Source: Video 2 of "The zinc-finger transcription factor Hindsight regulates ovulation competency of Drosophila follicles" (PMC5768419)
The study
The authors deplete the zinc-finger transcription factor Hindsight (Hnt) by RNAi in the follicle cells of late (stage-14) Drosophila egg chambers, and test what it does in ovulation. Egg chambers, also called follicles, are an oocyte surrounded by a layer of somatic follicle cells. They are isolated from females and studied in culture medium.

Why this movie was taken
It records calcium in isolated egg chambers in which the FC2 Gal4 driver, active in late stage-14 follicle cells, expresses both the calcium sensor GCaMP5G and the first hnt RNAi line (hntRNAi1). GCaMP5G is shown in grey and is brighter when calcium rises. Ionomycin, a calcium ionophore, was added after frame five of the acquisition to a final 5 µM. Single view of several egg chambers, Zeiss Axio Zoom microscope, stated acquisition 0.2 frames per second. The printed clock runs from 00:00 to 37:10, apparently minutes:seconds. No scale bar is visible. Control follicles are in a separate movie.

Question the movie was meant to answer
Does calcium in the follicle cells of these Hnt-depleted egg chambers change after ionomycin is added, and if so when and where?

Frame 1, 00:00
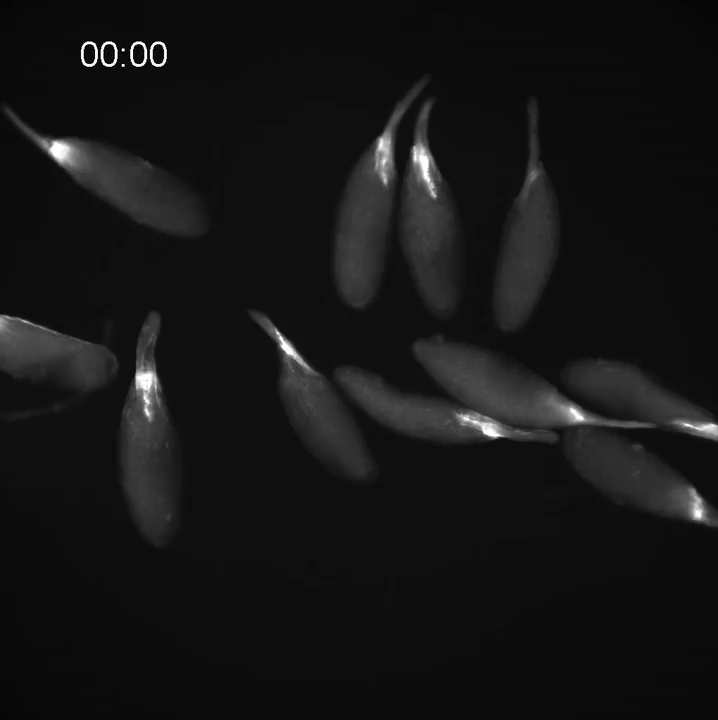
These are mature stage-14 follicles: each is a large, yolky oocyte in its eggshell, wrapped in a thin somatic follicle-cell layer. The slender dorsal appendages mark the anterior end, and the rounded end is posterior. In normal ovulation, as known from other work, octopamine activates the receptor Oamb on mature follicle cells and raises their calcium. That activates the protease Mmp2 in posterior cells, so the layer ruptures and releases the oocyte. Here the follicle cells carry hnt RNAi together with GCaMP5G. Ionomycin carries calcium across membranes without needing Oamb, so it tests whether calcium can still rise when the receptor is bypassed.

The follicles are now at baseline, before ionomycin. GCaMP5G is strong in the anterior cells around the appendage bases of most follicles, extending in streaks toward the body, but faint in one of the upper three. The main-body and posterior epithelium is uniformly dim, as expected for low resting calcium, though yolk and eggshell autofluorescence probably contribute. The anterior signal may reflect high calcium in those cells, but stronger sensor expression or cells piled around the appendages could also produce it; one frame cannot separate these. I see no clear posterior rupture, although the follicle cut off at the field's edge has a bright margin and may be damaged.

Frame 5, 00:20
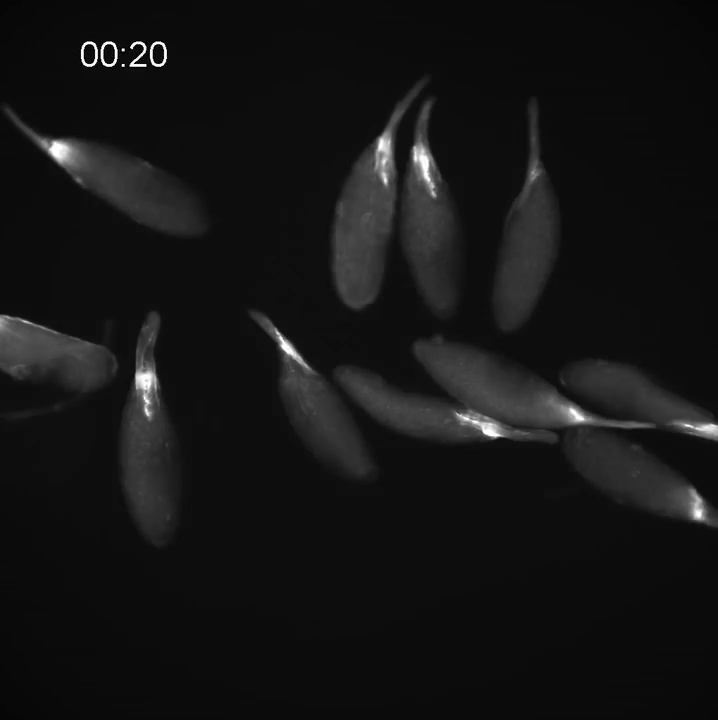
One follicle, the outermost of the upper three beside its close neighbour, now seems to raise calcium across its main-body follicle cells. From about 00:10 its GCaMP5G signal becomes modestly brighter from mid-body to the posterior pole, and the gain persists, with faint patches that may be individual cells or small groups. Its anterior signal hardly changes. The cut-off follicle also gains local bright patches, and the upper-left follicle brightens slightly along its anterior margin.

If the clock counts every acquired frame, 00:20 is frame five, so these changes precede the stated ionomycin addition. They could be spontaneous calcium entry, or a response to handling or damage; a slight shift in the brightened follicle's outline means movement could contribute. Early drug exposure would also fit if the clock and addition are not exactly aligned.

The other follicles stay near baseline, so there is no synchronous response yet, and I see no rupture.

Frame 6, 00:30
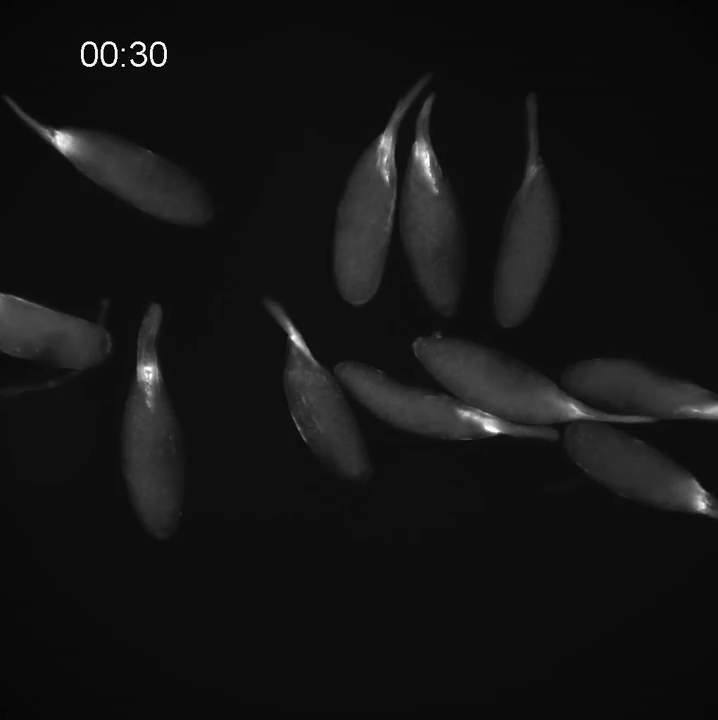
Calcium in the main-body follicle cells has not risen together across the group, even though ionomycin has probably just been added. Between these frames several follicles shift, and the one below the upper three moves and turns, as liquid added to the dish would make them do. The drug must still mix, reach the cells and insert into their membranes, so ten seconds or less of exposure may be too short for a bulk response.

GCaMP5G falls slightly in the anterior cells of several follicles, including the upper-left one. The follicle that turned now shows a bright lateral margin and faint streaks along its body. These could be early calcium rises in a few cells, but rotation and refocusing bring different cells into view, so I would not call them a response yet.

The outermost upper follicle's body has dimmed again while its inner margin brightened, so its earlier gain was not lasting and may have been transient calcium entry or movement. I see no new rupture.

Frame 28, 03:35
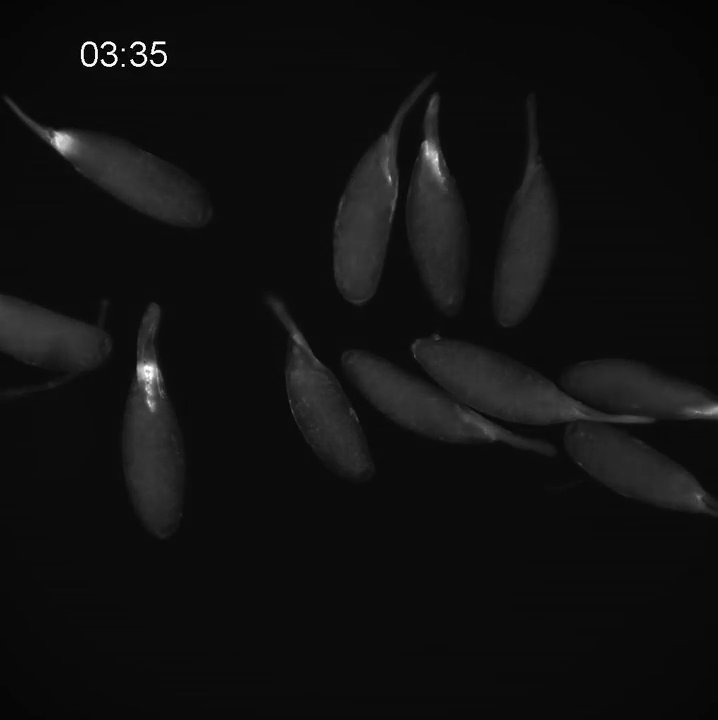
Calcium rises in the main-body follicle cells one follicle at a time, and these rises do not last. In the outermost upper follicle, GCaMP5G brightens by 01:05 from shoulder to posterior pole, strongest along the margins where the thin layer is seen edge-on, then fades slowly to near baseline by 03:35. This larger second rise makes its earlier gain look like real calcium activity rather than movement. In the follicle that turned, patches along the flanks brighten around 02:35 to 03:00 and fade; the middle upper follicle brightens briefly along one flank. The third stays dim.

Ionomycin entry followed by pumping could explain these rises, but uneven drug delivery, spontaneous activity or handling remain possible.

Anterior GCaMP5G also drops in several follicles, mostly after 02:35, but persists in the upper-left and lower-left ones. Falling calcium would fit, meaning expression alone did not set that signal; sensor leakage or rotation could contribute. I see no rupture.

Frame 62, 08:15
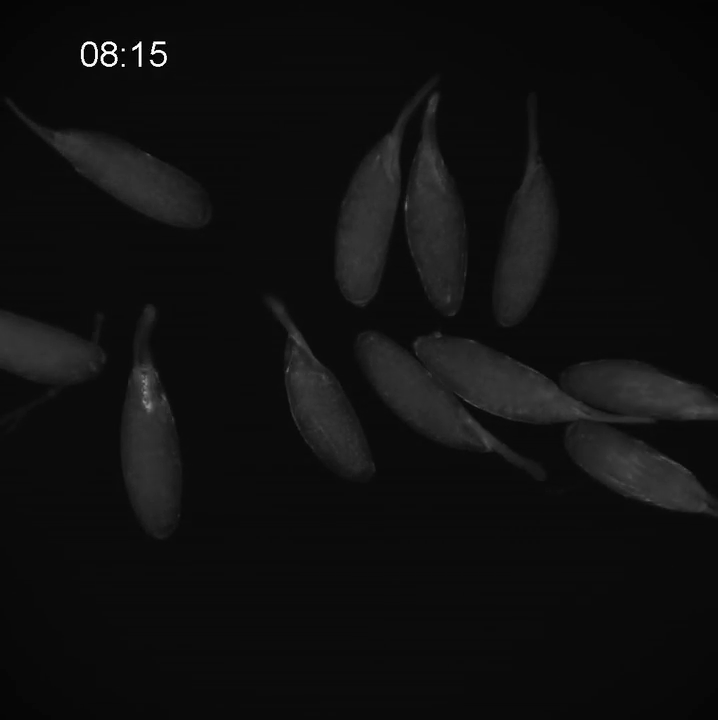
The anterior follicle cells lose their GCaMP5G signal one follicle at a time, while new calcium rises begin in the bodies of others. Around the appendage bases, the middle upper follicle is already fading as this interval opens and has lost most of its signal by about 04:40. The upper-left follicle falls mainly between 04:25 and 05:55. The lower-left follicle slips from about 05:30 and dims faster after 06:45, leaving a beaded row that is probably individual cells. This staggered timing argues against bleaching or a focus change. Calcium could be falling, but with ionomycin still present, cells overloaded with calcium may instead be losing membrane integrity and leaking the sensor; brightness alone cannot separate these.

From about 06:00 to 07:00, a few cells light up and flicker along one flank of the middle upper follicle and of a central one. By about 08:05, broader streaks of GCaMP5G spread over both follicles at the right edge, more strongly over the lower one. Body cells therefore can still raise calcium, first as scattered cells and then in groups, perhaps because the drug enters or is buffered differently in each follicle. No follicle layer visibly ruptures.

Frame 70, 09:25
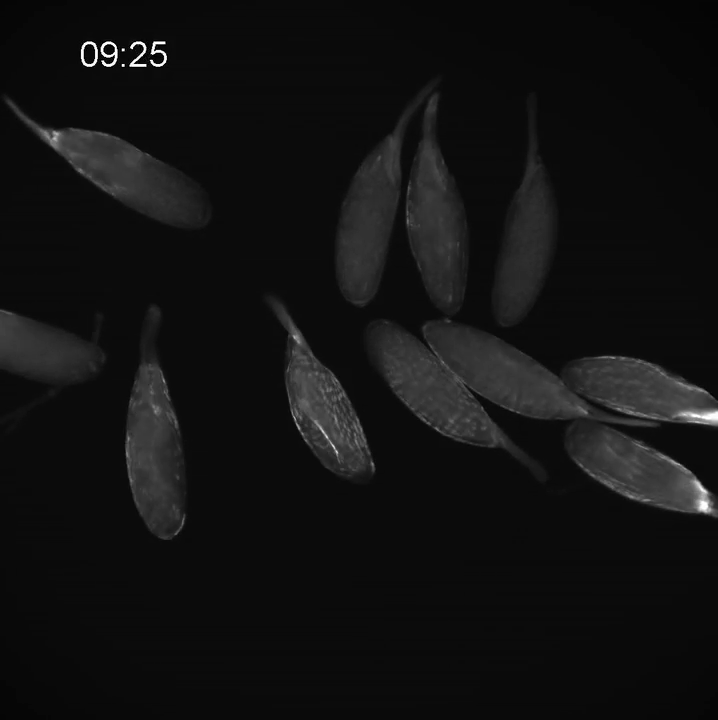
Calcium now rises in the follicle cells of most follicles within about a minute, the broadest response so far. Separate follicles share no cell contacts, so this clustering points to a common cause, probably ionomycin entry finally outrunning pumping and buffering. The two right-edge follicles, which began streaking just before, lead; their bodies rose first, but both become brightest anteriorly. The follicle that turned, the one beside it and the lower-left one follow from about 09:00. Cell-sized GCaMP5G spots show many cells responding unevenly; in the follicle beside the turned one, they appear near the anterior end, then spread over the body by 09:15. The other central follicle brightens more evenly, rising gradually over its body and along its flanks.

GCaMP5G also returns at the upper-left follicle's appendage base, so sensor leakage cannot explain all the earlier anterior loss there. Hnt-depleted cells can therefore raise calcium. The middle upper follicle shows only patches along its flanks, and the upper follicles on either side of it stay dim.

A bright line along the turned follicle may be a fold or an early tear in the layer; I see no clear rupture.

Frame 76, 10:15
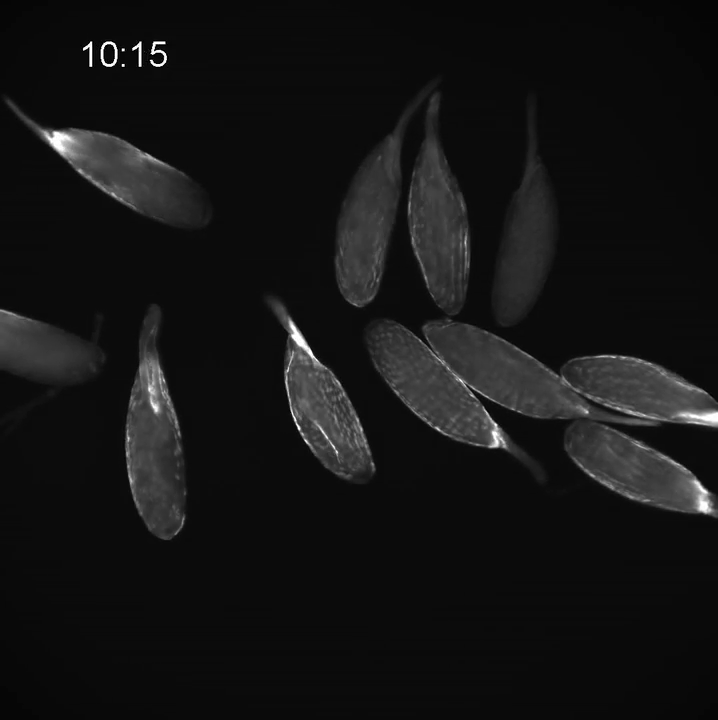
Calcium now spreads to the anterior cells around the appendage bases and into follicles that were lagging, while the cells that responded earlier stay bright. In the turned follicle, its neighbour and the lower-left one, the body responded first and the anterior cells follow: GCaMP5G climbs there from about 09:30 in the first and lower-left, but sharply only around 10:05 in the neighbour. The upper-left follicle instead brightens most anteriorly, with its posterior still dim. In the outermost upper follicle, cell-sized patches light up at the posterior end from about 09:50. The middle upper follicle joins over the same minute, as flank cells and then long streaks brighten over its body while its appendage base stays dark. No single direction of spread holds for all.

The strong return in the lower-left and upper-left anterior cells shows they kept usable sensor, so falling calcium now explains their earlier dimming better than leakage. Ionomycin influx is probably sustained, with each cell's pumping setting the delay. The third upper follicle remains dim so far, through weak expression or poor response.

The turned follicle's bright line does not widen, favouring a fold over a tear; I see no rupture.

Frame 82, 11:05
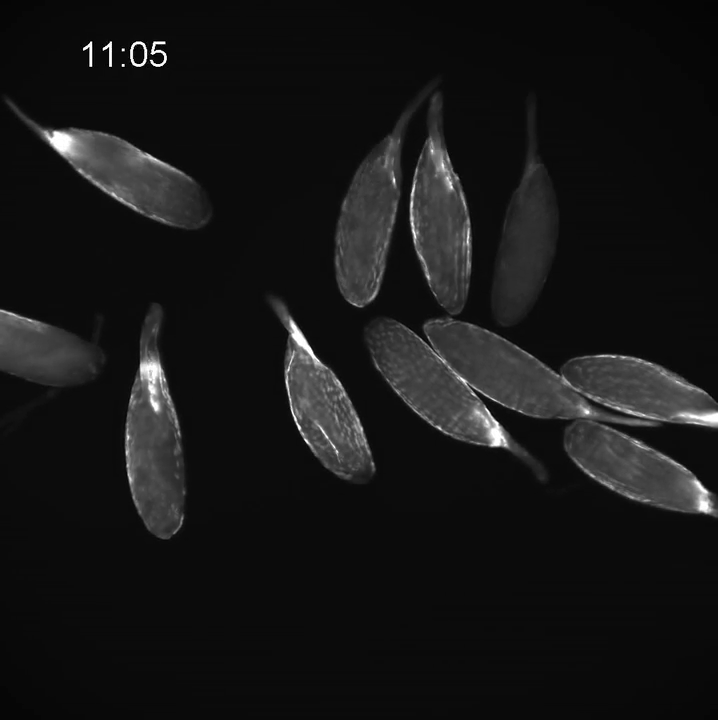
The calcium rise now reaches the anterior follicle cells of the lagging follicles, while the layers that responded earlier hold or slightly extend their raised level. In the middle upper follicle, whose flanks and body lit up before 10:15, GCaMP5G climbs around the appendage base from about 10:30 and in streaks over the anterior shoulder, which strengthen through 11:05. Its outermost neighbour, which lit up at the posterior end earlier, now gains anterior streaks too. The upper-left follicle goes the other way, its rise advancing from the anterior end into the dim posterior. Body-before-anterior order thus recurs in several follicles but not all, perhaps because regions pump or buffer calcium differently, or because the drug reaches them at different times.

Around the appendage bases, the lower-left follicle brightens strongly, and in the follicle beside the turned one bright patches extend from the base onto the body. The middle upper follicle's anterior signal had almost vanished by 05:55, so its return is further evidence against wholesale sensor loss there.

By 11:05 the third upper follicle also begins to respond, weakly: a thin bright strip appears along one flank near its anterior shoulder. I see no rupture.

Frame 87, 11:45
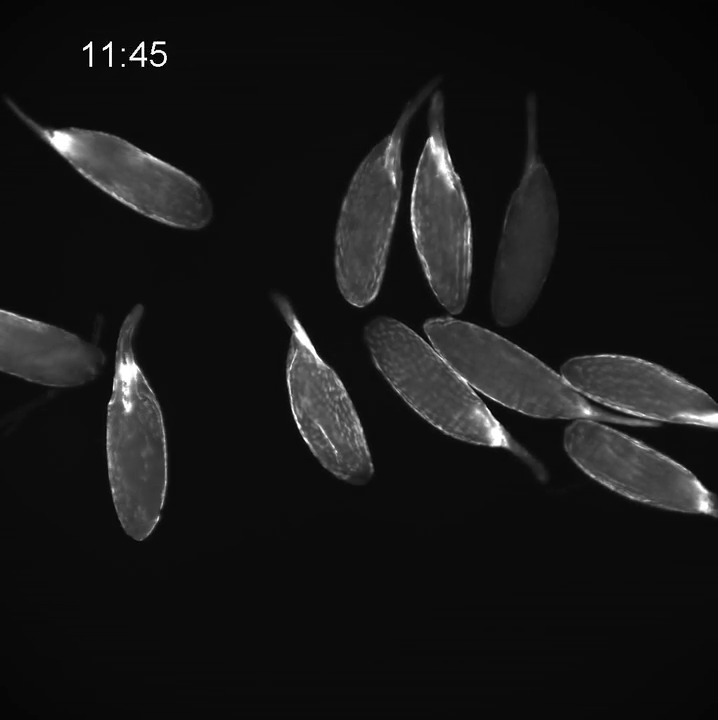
The anterior follicle cells of the middle and outermost upper follicles go on raising their calcium, while most other layers approach a plateau. Around the middle follicle's appendage base, GCaMP5G climbs steadily, and the earlier streaks thicken into a nearly continuous bright patch over the shoulder. Their bodies were already bright, so the body-before-anterior order holds in both, as expected if these late cells are now losing the balance between ionomycin entry and pumping. In the upper-left follicle the last posterior cells catch up.

The lower-left follicle drifts slowly, then shifts and probably rolls by 11:45. Its flank signal sharpens into a nearly continuous rim and a small step appears at its anterior shoulder. Because rolling brings different cells edge-on, I would not read the rim as a new calcium rise. The step could be the layer puckering or starting to loosen, but no oocyte surface is visibly exposed.

The third upper follicle's response grows but stays confined to a thin strip along its anterior flank, so its layer probably carries little sensor. Posterior ends stay covered: several minutes of raised calcium have not yet produced visible rupture.

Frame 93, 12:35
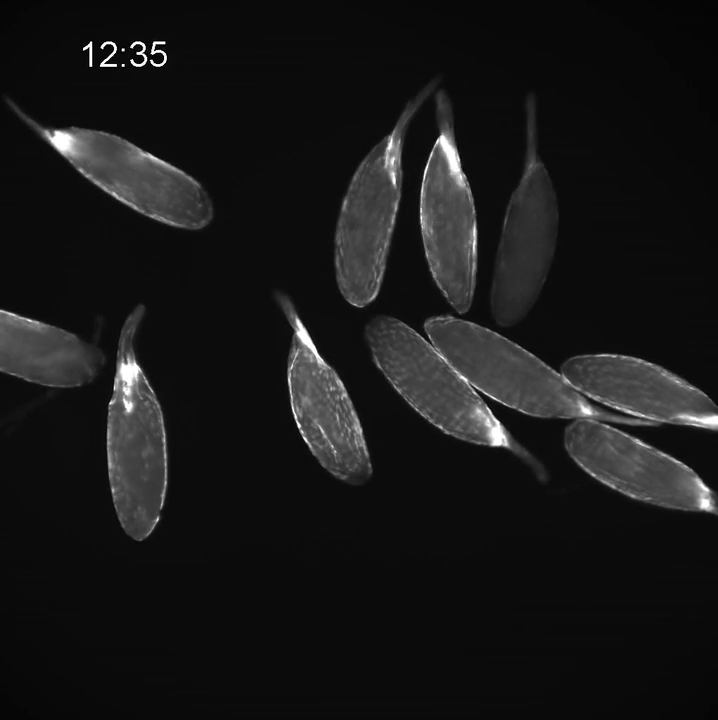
The follicle cells hold their raised calcium, and the clearest climb is now in the anterior cells of the outermost upper follicle. GCaMP5G there strengthens steadily around the appendage base, while the middle follicle's anterior cells gain only a little more before 12:25; their brightest part is already at the top of the recorded range, so further rises would be hidden. Elsewhere body and anterior signals stay nearly level, so ionomycin entry and pumping have probably balanced, or the sensor is near its ceiling. The third upper follicle's weak flank strip continues to grow.

By 12:35 the middle upper follicle has abruptly shifted and begun to roll, which brings different cells into view along its margins. That change of pattern is therefore not calcium spreading. The two flanking follicles stay put, which argues against bulk flow. A change in tension within the layer could tip a follicle resting on the dish, but that is a guess.

The turned follicle's bright line weakens without a gap opening, further favouring a fold. The lower-left follicle's shoulder step persists without visibly widening. I see no rupture.

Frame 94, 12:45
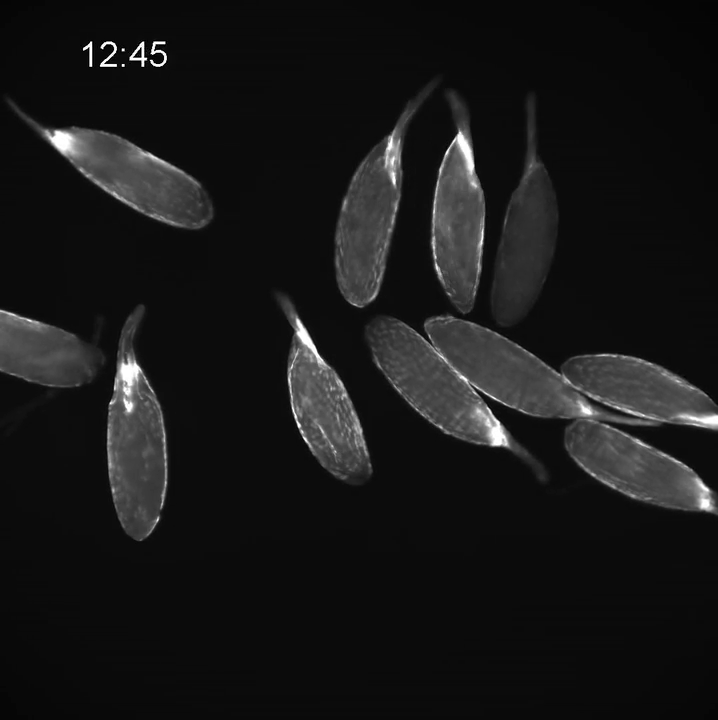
Calcium stays on its plateau in the follicle cells, and the only clear change is that the middle upper follicle keeps rolling. Its posterior tip hardly moves while its anterior end swings toward the dim third follicle, so it pivots on the dish rather than being carried along. The broad anterior GCaMP5G patch narrows to a strip along one side of the appendage base, and the flank lines near the posterior end change too. Both fit the same bright cells turning edge-on, not calcium falling within ten seconds.

The roll also brings a small shoulder notch into profile just behind that strip. This is probably the normal contour below the appendage base, although slight puckering of the layer cannot be excluded.

Its neighbours neither move nor change in brightness, so local settling is likelier than flow. The layer still covers the posterior tip, and I see no rupture or escaping oocyte.

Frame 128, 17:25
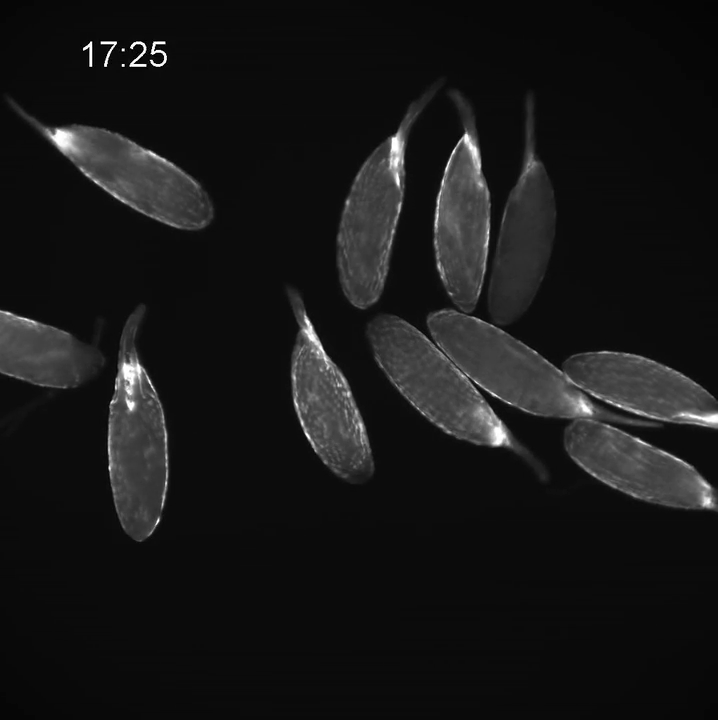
The follicle cells keep their calcium raised for almost five more minutes, so the response is now sustained, unlike the brief rises before 08:15. Body GCaMP5G sags only slightly in the responding follicles, as expected if ionomycin keeps letting calcium in about as fast as the cells pump it out, or if the sensor is near its ceiling. The anterior cells of the middle upper, turned and lower right-edge follicles dim gradually, while the upper-left and lower-left ones stay bright. Calcium extrusion could be regaining ground locally, but bleaching, sensor loss or slow drift could contribute. The third upper follicle keeps its weak rim and anterior strip.

In the cut-off follicle, whose layer brightened along with the others, the edge of the follicle-cell sheet begins to draw back from the egg's visible tip at about 13:20. By 17:25 it has moved about a twentieth of a follicle length, uncovering a dimmer surface, while the tip stays still. The sheet is probably sliding; whether from earlier damage or as the start of a rupture is not yet clear.

In the other follicles, visible posterior ends stay covered. In other work ionomycin-induced rupture is scored after three hours (PMC4608792), so this does not yet show a defect.

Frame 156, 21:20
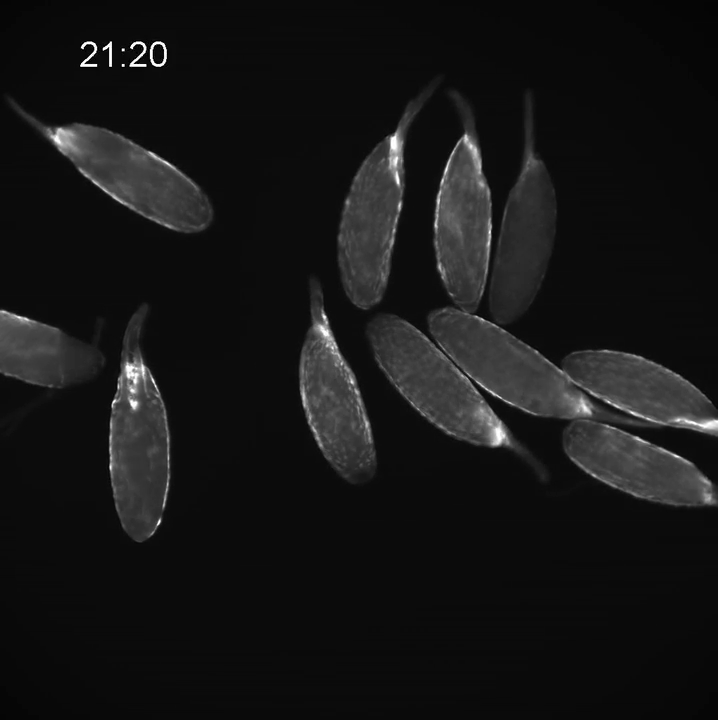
The follicle cells still hold raised calcium across most main bodies, but the level is sagging: body and flank GCaMP5G falls by about a tenth over four minutes. Ionomycin entry and pumping may no longer balance exactly, although bleaching or sensor leakage would look the same. The fall is steeper around the appendage bases of the upper-left, turned and lower right-edge follicles, extending the anterior decline to the upper-left follicle, which had stayed bright. The lower-left anterior cells remain bright.

From about 19:25 the turned follicle pivots slowly around its nearly fixed posterior end and probably rolls. Its softer body spots therefore partly reflect different cells in view, not simply falling calcium.

In the cut-off follicle, the sheet's edge keeps drawing back from the stationary egg tip, somewhat faster than before, and now forms a sharp boundary between a bright layer and a dim, bare end. The steady movement makes sliding much likelier than a roll exposing an old defect. In the other follicles no layer ruptures. The third upper one keeps only its weak flank strip.

